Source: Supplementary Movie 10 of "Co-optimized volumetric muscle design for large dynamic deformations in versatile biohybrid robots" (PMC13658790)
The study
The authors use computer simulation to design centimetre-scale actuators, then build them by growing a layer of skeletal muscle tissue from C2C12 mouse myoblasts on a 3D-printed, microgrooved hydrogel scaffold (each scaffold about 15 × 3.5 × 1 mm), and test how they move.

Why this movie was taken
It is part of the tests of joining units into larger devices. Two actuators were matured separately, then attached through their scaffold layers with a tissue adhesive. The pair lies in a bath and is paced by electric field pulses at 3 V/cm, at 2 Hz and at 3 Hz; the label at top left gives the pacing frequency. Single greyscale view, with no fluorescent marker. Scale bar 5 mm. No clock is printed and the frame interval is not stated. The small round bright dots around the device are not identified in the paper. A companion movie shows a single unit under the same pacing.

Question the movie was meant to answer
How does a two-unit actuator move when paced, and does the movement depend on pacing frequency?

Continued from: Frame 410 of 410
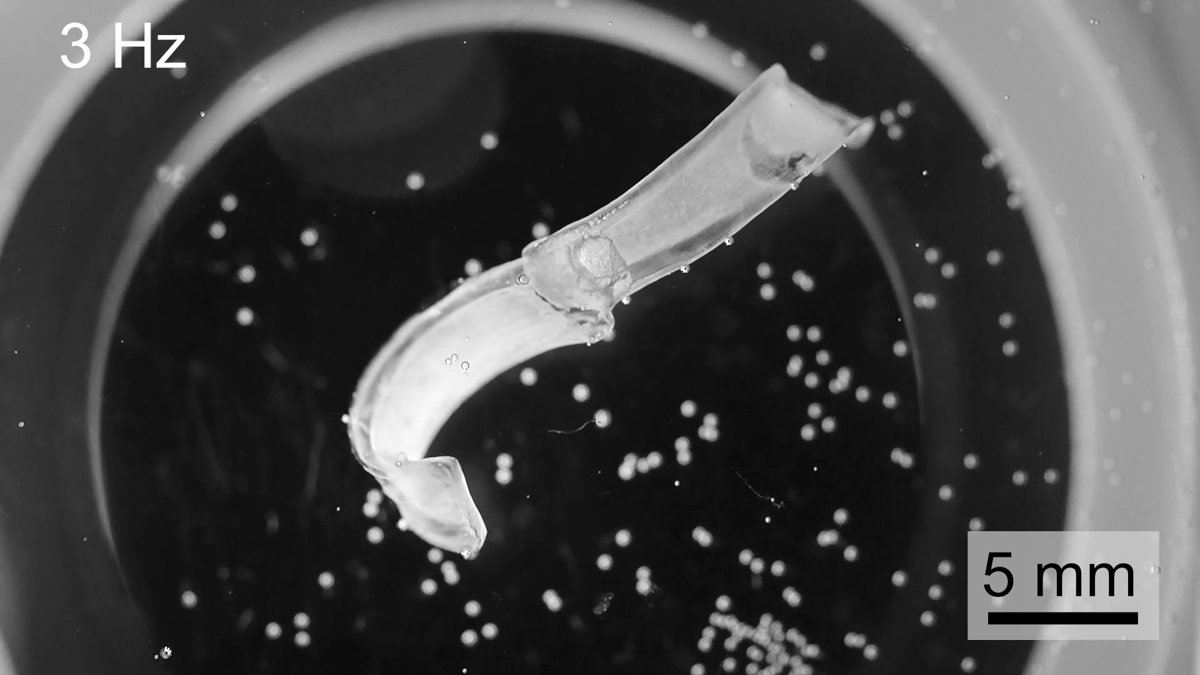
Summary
In each unit, C2C12-derived muscle shortens along its hydrogel strip when the field pulse triggers a twitch. The gel stores elastic energy and reopens as tension falls, presumably as calcium is recaptured. One unit is strongly curved and the other curves gently the opposite way; this S-shape is present at rest (frames 48 and 229), so twitches ride on a built-in bend. Beats every 12.5 frames at 2 Hz and 8.3 at 3 Hz give about 25 frames per second. At 2 Hz (frames 48–228) the first three relaxations are incomplete, stopping 0.6, 0.5 and then 0.3 mm short of rest. A steady beat follows, with a stroke of about 1.1 mm at the curved tip, nearly 2 mm end to end, and no visible fatigue. At frame 229 the label changes to 3 Hz and the device is suddenly turned and displaced, a break in the recording and not travel. One clear twitch is followed by a gap of two pulse intervals. From about frame 250 to 285 twitches partly sum: the tip stays about 1 mm short of rest and each beat moves it only 0.4–0.6 mm. Recoil then improves beat by beat until, by about frame 360, the stroke is about 0.9 mm and the reopening is as complete as at 2 Hz.

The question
The two-unit device moves by bending: both units draw their free ends toward the joint and release them, following the pulses at both frequencies apart from the one gap at the start of 3 Hz. Movement does depend on frequency, but the dependence changes with time. Early at 3 Hz the stroke is about half that at 2 Hz, with contraction held between beats; after some 4–5 s it recovers to within 15–20% of the 2 Hz stroke. This is one recording per frequency, with the device lying differently, so order, position and rest are not controlled. Neither segment shows clear travel. The joint shifts by a few tenths of a millimetre, while at 2 Hz the pair turns by about 3° over 5 s, and by less at 3 Hz; beating or a bath current could cause this.

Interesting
1. Recoil improves with activity. After the start of each recording, reopening becomes more complete, within about four beats at 2 Hz and about fifteen at 3 Hz. Faster calcium reuptake or cross-bridge release is plausible; freer movement through the fluid is an alternative. The change is well supported, its cause is not. Image calcium and force together from the first pulse, and slow calcium reuptake.

2. Pulses may go unanswered at 3 Hz. Both units make no clear twitch at one expected pulse near frame 238. In the companion movie of single units, two are in view: one follows 3 Hz, but the other beats at 1.5 Hz, every second pulse. Some tissue may therefore be near its limit of excitability at 3 V/cm, though a missing pulse could explain the gap here. Record the pulses and raise the field strength.

3. Unequal, slightly offset strokes. The curved unit's tip moves about one and a half times as far toward the joint as the other end, and at 2 Hz peaks 40–80 ms later although both start together. The straighter unit's tissue looks fainter, with a dark patch near its far end, so it may carry less or damaged muscle; floor contact, gel stiffness or drag on the longer swing could also explain this. Separate the units, measure force, and stain for myosin and viability.

